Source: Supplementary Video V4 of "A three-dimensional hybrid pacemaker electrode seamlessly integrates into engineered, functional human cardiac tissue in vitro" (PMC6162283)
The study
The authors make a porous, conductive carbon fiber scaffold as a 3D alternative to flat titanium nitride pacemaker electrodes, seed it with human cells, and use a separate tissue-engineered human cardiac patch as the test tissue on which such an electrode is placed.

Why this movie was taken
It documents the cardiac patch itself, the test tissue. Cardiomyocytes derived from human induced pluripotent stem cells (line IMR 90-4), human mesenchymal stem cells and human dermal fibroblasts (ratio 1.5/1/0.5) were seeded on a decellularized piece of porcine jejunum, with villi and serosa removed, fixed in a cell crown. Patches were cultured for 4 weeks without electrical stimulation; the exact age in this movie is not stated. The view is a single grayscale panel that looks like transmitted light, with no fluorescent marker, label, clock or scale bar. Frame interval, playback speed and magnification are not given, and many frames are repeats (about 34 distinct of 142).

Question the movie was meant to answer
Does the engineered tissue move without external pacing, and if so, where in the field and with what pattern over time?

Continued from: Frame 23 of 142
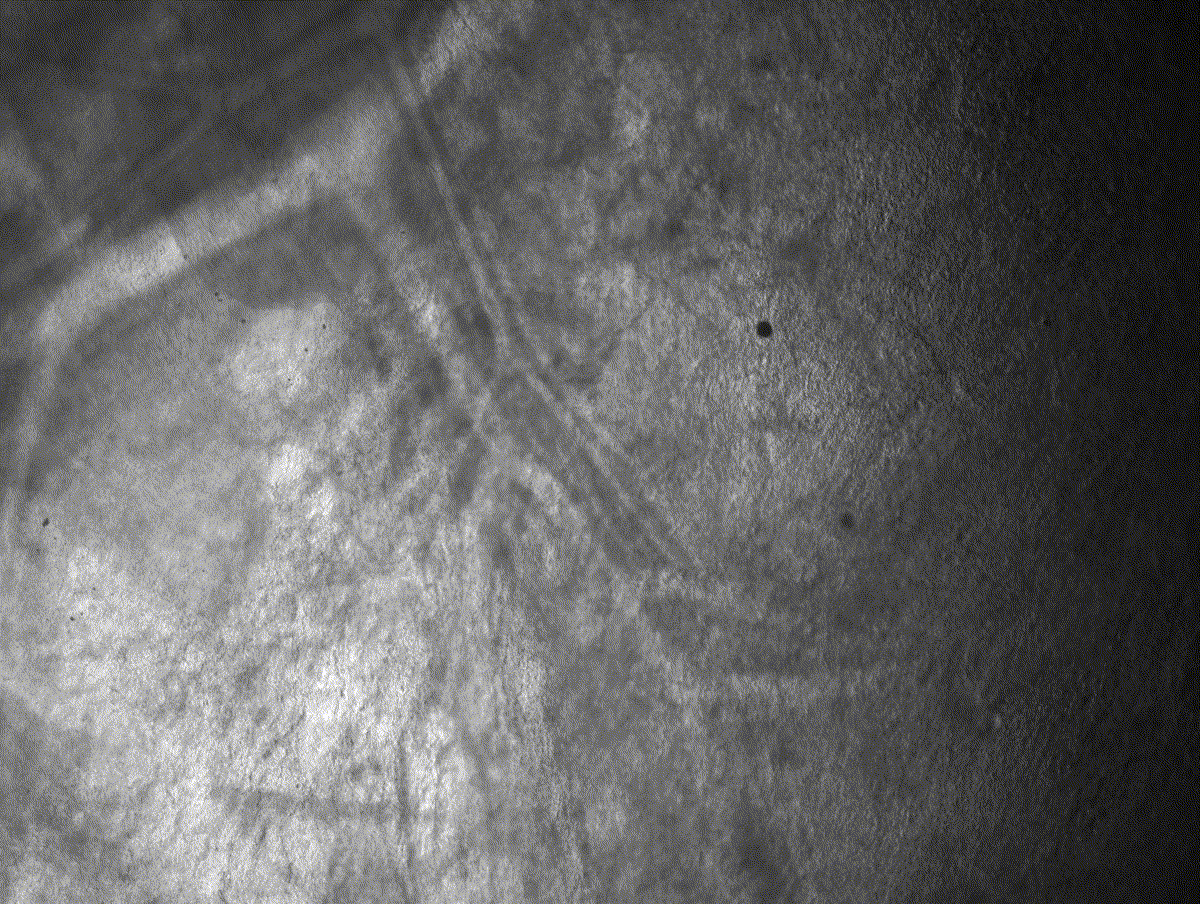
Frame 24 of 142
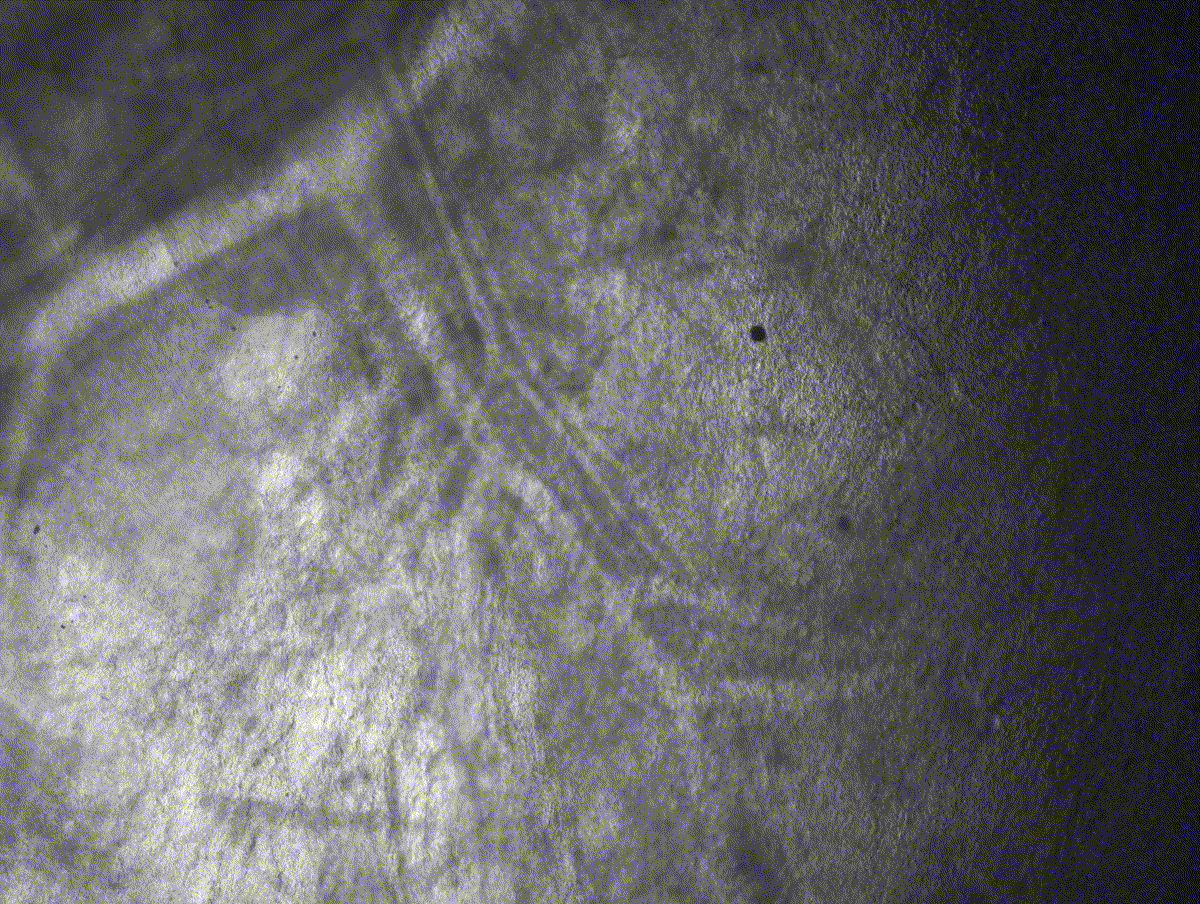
The patch is relaxing: its muscle is letting go and the stretched matrix is probably pulling the tissue back toward resting length. The streaked tissue, branch point and thick band travel as a near-block toward the side where the thick band curves away, with a component away from the straight part of that band. This is the largest step of the return so far, so the turnaround was not just a small rebound, which strengthens the twitch reading.

The dark spot now moves roughly 60% as far as the streaked tissue, the fainter spot about a third, and the farthest tissue hardly at all. Tissue on both sides of the dark spot is thus lengthening again. The side beyond the spot is ahead: it has recovered about half of its shortening, against about a quarter between the spot and the branch point. Cardiomyocytes beyond the spot may be losing tension earlier, although uneven stiffness and elastic recoil make it hard to map which cells were active. Only one turnaround has been seen, so rhythm is still unproven.

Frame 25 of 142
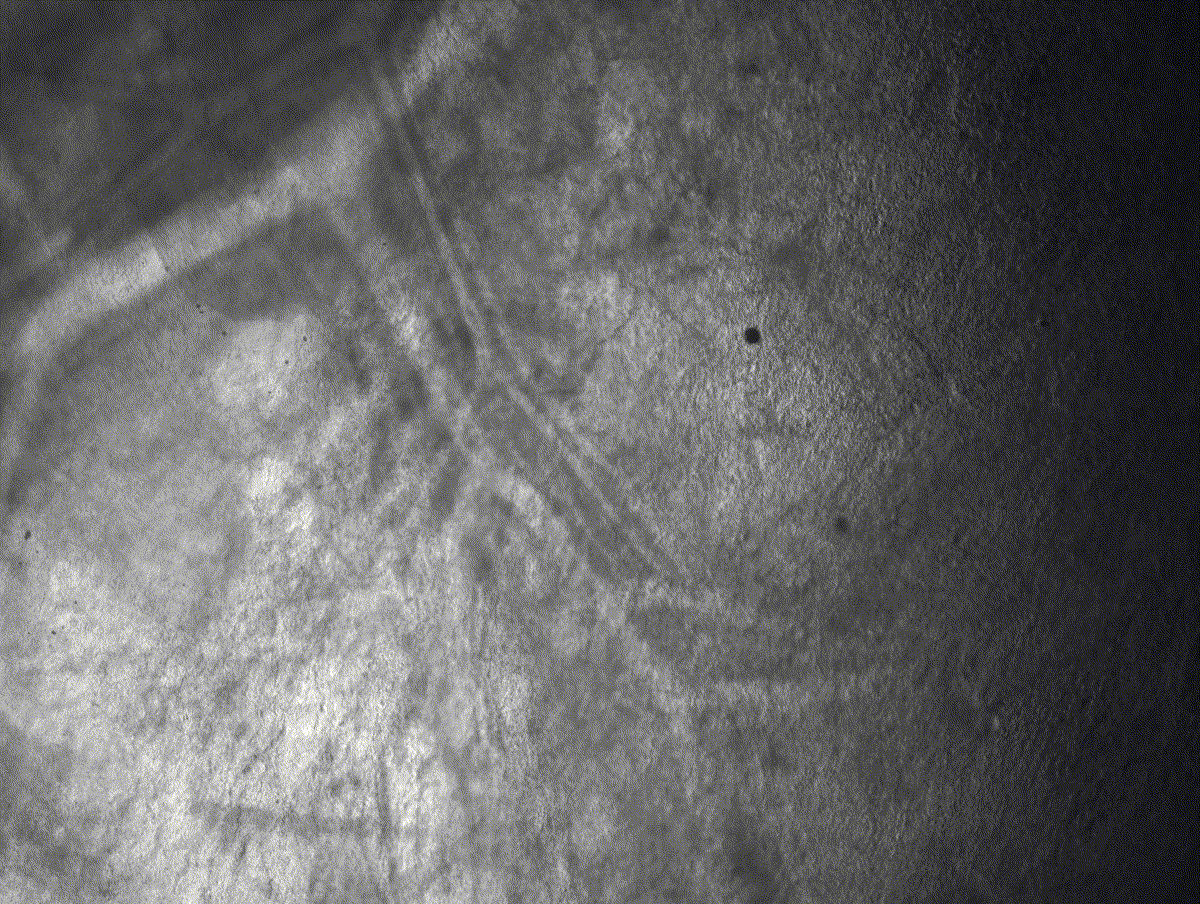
The patch is still relaxing in the unpaced state: falling muscle tension is probably letting the stretched matrix draw it back toward resting length. The streaked tissue and thick band make another clear step, a little smaller than the last, toward the side where the thick band curves away, still with a component away from that band's straight part. Relaxation has not yet reached the near-still state seen before the beat.

The dark spot moves about half as far as the streaked tissue, the fainter spot a little over a quarter and the farthest tissue only slightly. Tissue beyond the dark spot stays ahead: about two-thirds of its shortening has gone, against some 40% between the spot and the branch point. Relaxation therefore reaches half recovery one to two frames earlier on the far side. Earlier calcium clearance there could cause this, but so could differences in matrix stiffness or viscosity, so it is not a map of excitation. Displacement near the branch point is slightly smaller than farther out, so the streaked side is not perfectly rigid. Rhythm still needs a second beat.

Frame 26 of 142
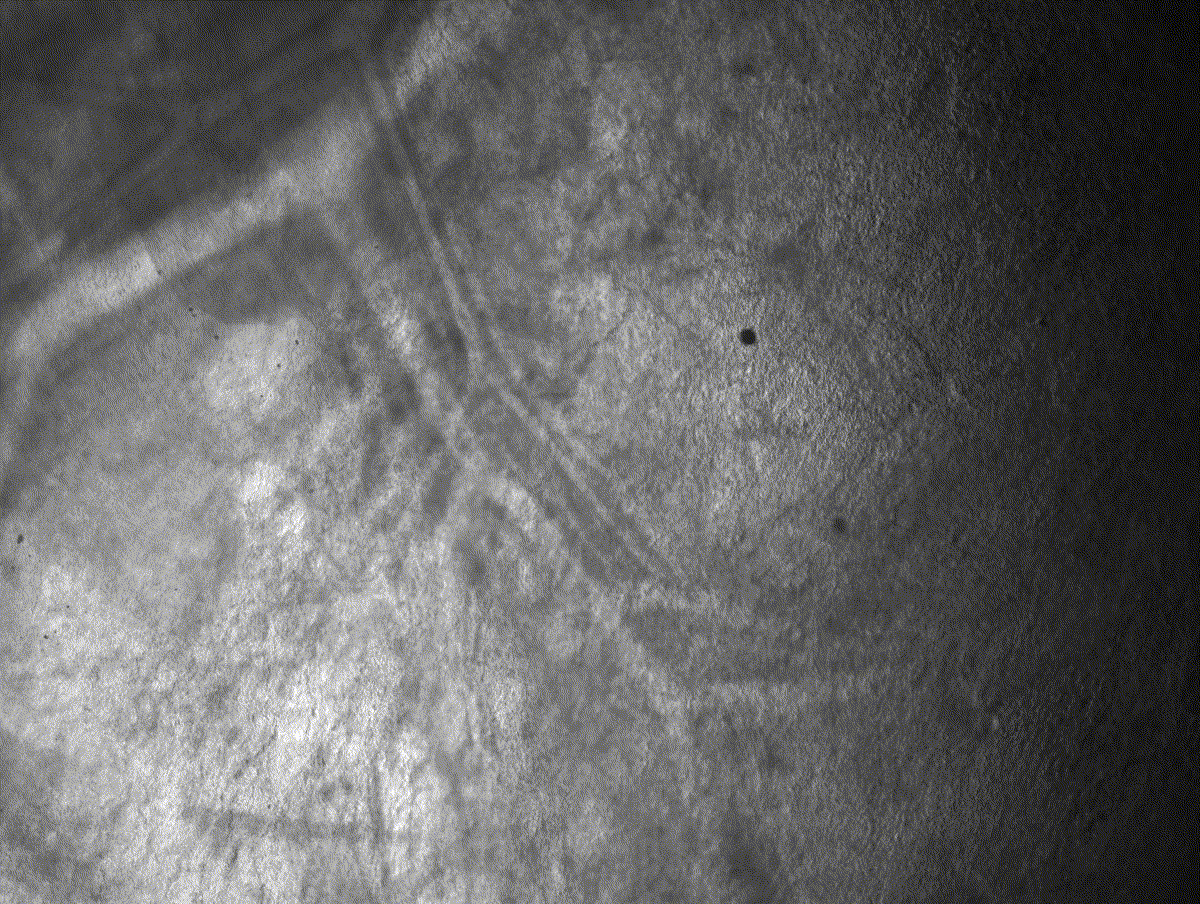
The patch is still relaxing, so its cardiomyocytes are probably still losing tension as calcium is cleared. The streaked tissue, branch point and thick band take a fourth consecutive step back toward the side where the thick band curves away, and the steps are shrinking. The return has now lasted longer than the three fast inward steps and is not finished, although the frame interval is unknown. Unhurried relaxation fits immature stem-cell-derived cardiomyocytes, whose calcium transients are slower and whose calcium pump is scarcer than in adult cells (PMC4055054). Viscous drag from the jejunal matrix and non-muscle cells could also slow it.

The dark spot moves a little over half as far as the streaked tissue, the fainter spot about a quarter, and the farthest tissue almost not at all. The same zone thus keeps lengthening, with the streaked side carried along. That gradient points to one mechanically coupled unit, but cannot show whether its cells were excited together.

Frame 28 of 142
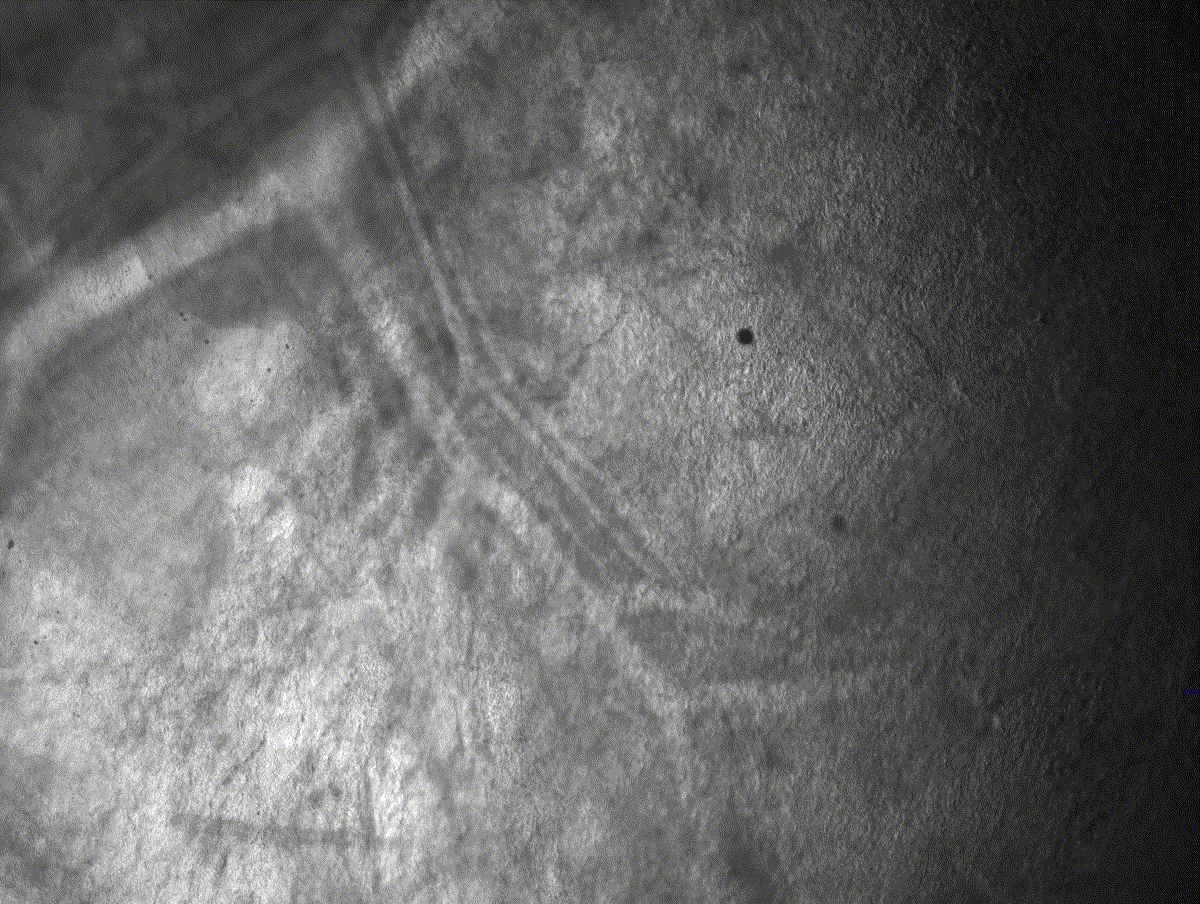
The patch is in the later, slowing part of relaxation, with cardiomyocyte tension probably nearly gone and the matrix supplying most of the remaining return. The streaked tissue, branch point and thick band still slide toward the side where the thick band curves away, and the streaked tissue also keeps moving away from that band's straight part. The second of the two steps is only about two-thirds as large as the first. A fast inward phase followed by a return that tapers off fits a twitch, with falling calcium and shrinking elastic force both able to produce the slowdown.

The dark spot moves only about a fifth as far as the streaked tissue, nearly all of it in the first step. The fainter spot and the farthest tissue have already turned back toward the side of the thick band's straight part, having been carried beyond their resting places. Tissue beyond the dark spot has almost regained its resting length, so lengthening is now concentrated between the spot and the streaked side. Muscle beyond the spot may have relaxed earlier, or tissue near the paired lines may be more viscous. Rest has not been reached, and rhythm still needs a second beat.

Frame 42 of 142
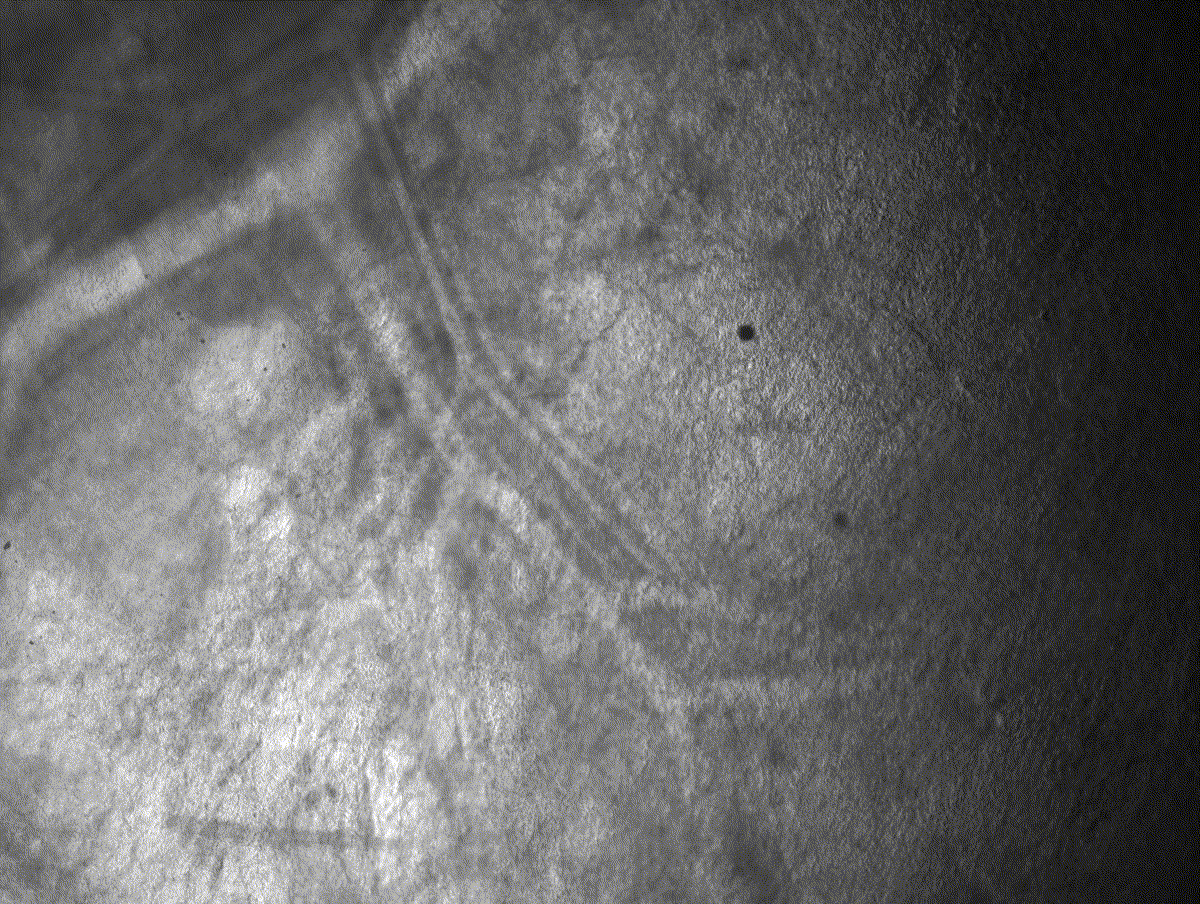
The patch has come to rest between beats: relaxation is essentially complete, so calcium is probably back at diastolic levels and few cross-bridges remain attached. The streaked tissue and thick band make one last small slide toward the side where the thick band curves away, and then hold almost still for some ten frames.

During that last slide the dark spot, the fainter spot and the farthest tissue move back together, by nearly equal amounts, away from the streaked side, and then stop as well. Equal displacement means little strain among them. Because they had been carried past their resting places and stop when the recoil ends, elastic settling linked to the beat is more likely than slow drift; the same shift closed the opening movement. The remaining lengthening lies mainly between the streaked side and the dark spot.

The sequence of tapering return followed by quiet repeats the movie's opening, strengthening the view that the opening was recoil from an earlier beat. During the pause, spontaneously active cardiomyocytes are probably depolarizing toward threshold, which displacement cannot show. In the last frame the band and the streaked tissue edge very slightly toward the side of the band's straight part, perhaps the start of another beat.

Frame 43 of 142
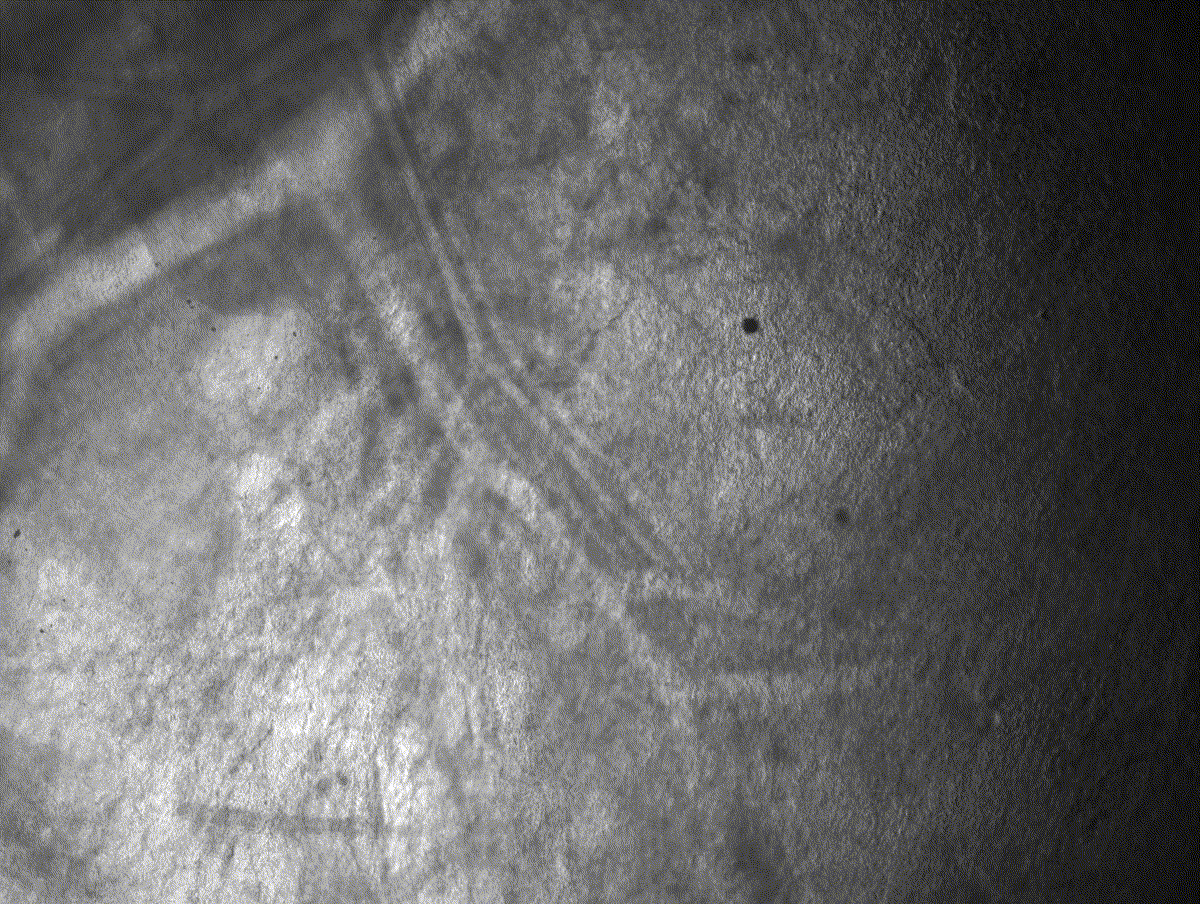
The patch has begun a second spontaneous inward movement, the repeat needed to support beating. After the pause, the streaked tissue, branch point and thick band jump together in one step toward the dark spot, with a clear component toward the thick band. Elastic recoil, my remaining alternative, should settle rather than restart from rest, so renewed calcium-triggered shortening of cardiomyocytes is now much the better explanation.

The dark spot moves about half as far as the streaked tissue, the fainter spot about a third and the farthest tissue barely. The same broad zone is thus shortening, with some shear, while the streaked side is again carried nearly as a block. That suggests similar muscle is recruited through the same matrix.

This onset comes about 24 frames after the last, but one interval cannot establish regularity, and without a known frame interval it gives no rate. Pacemaker-like depolarization within the patch probably triggered it; the origin remains unknown.

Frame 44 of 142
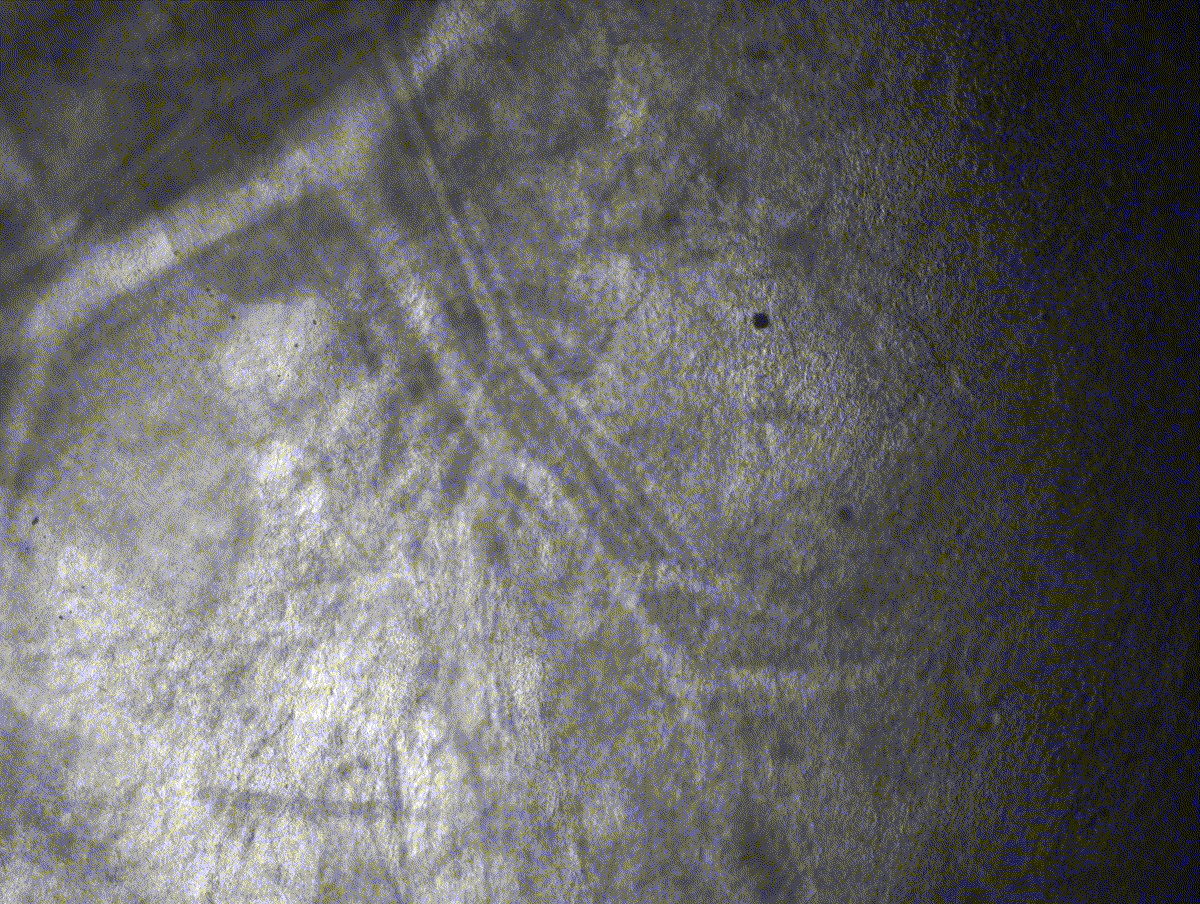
The patch is still shortening in its second beat, so calcium is probably high enough to keep cross-bridges cycling in its cardiomyocytes. The streaked tissue, thick band and upper paired lines take another large step toward the dark spot, again with a component toward the thick band, and nothing has turned back.

The dark spot moves about half as far as the streaked tissue, the fainter spot roughly a fifth, and the farthest tissue hardly at all, close to the pattern at the same stage of the first beat. That repetition suggests the same muscle works through the same matrix each time, as expected if excitation spreads through a stable coupled network, though similar anchoring alone would favour it.

The lower fork of the diagonal branch, past the paired lines, also lags at about half the streaked tissue's displacement, yet the branch itself hardly changes length. Compression therefore runs across the branch, between it and the lower streaked tissue, where fine ridges sharpen again; this margin is probably squeezed passively by neighbouring muscle.

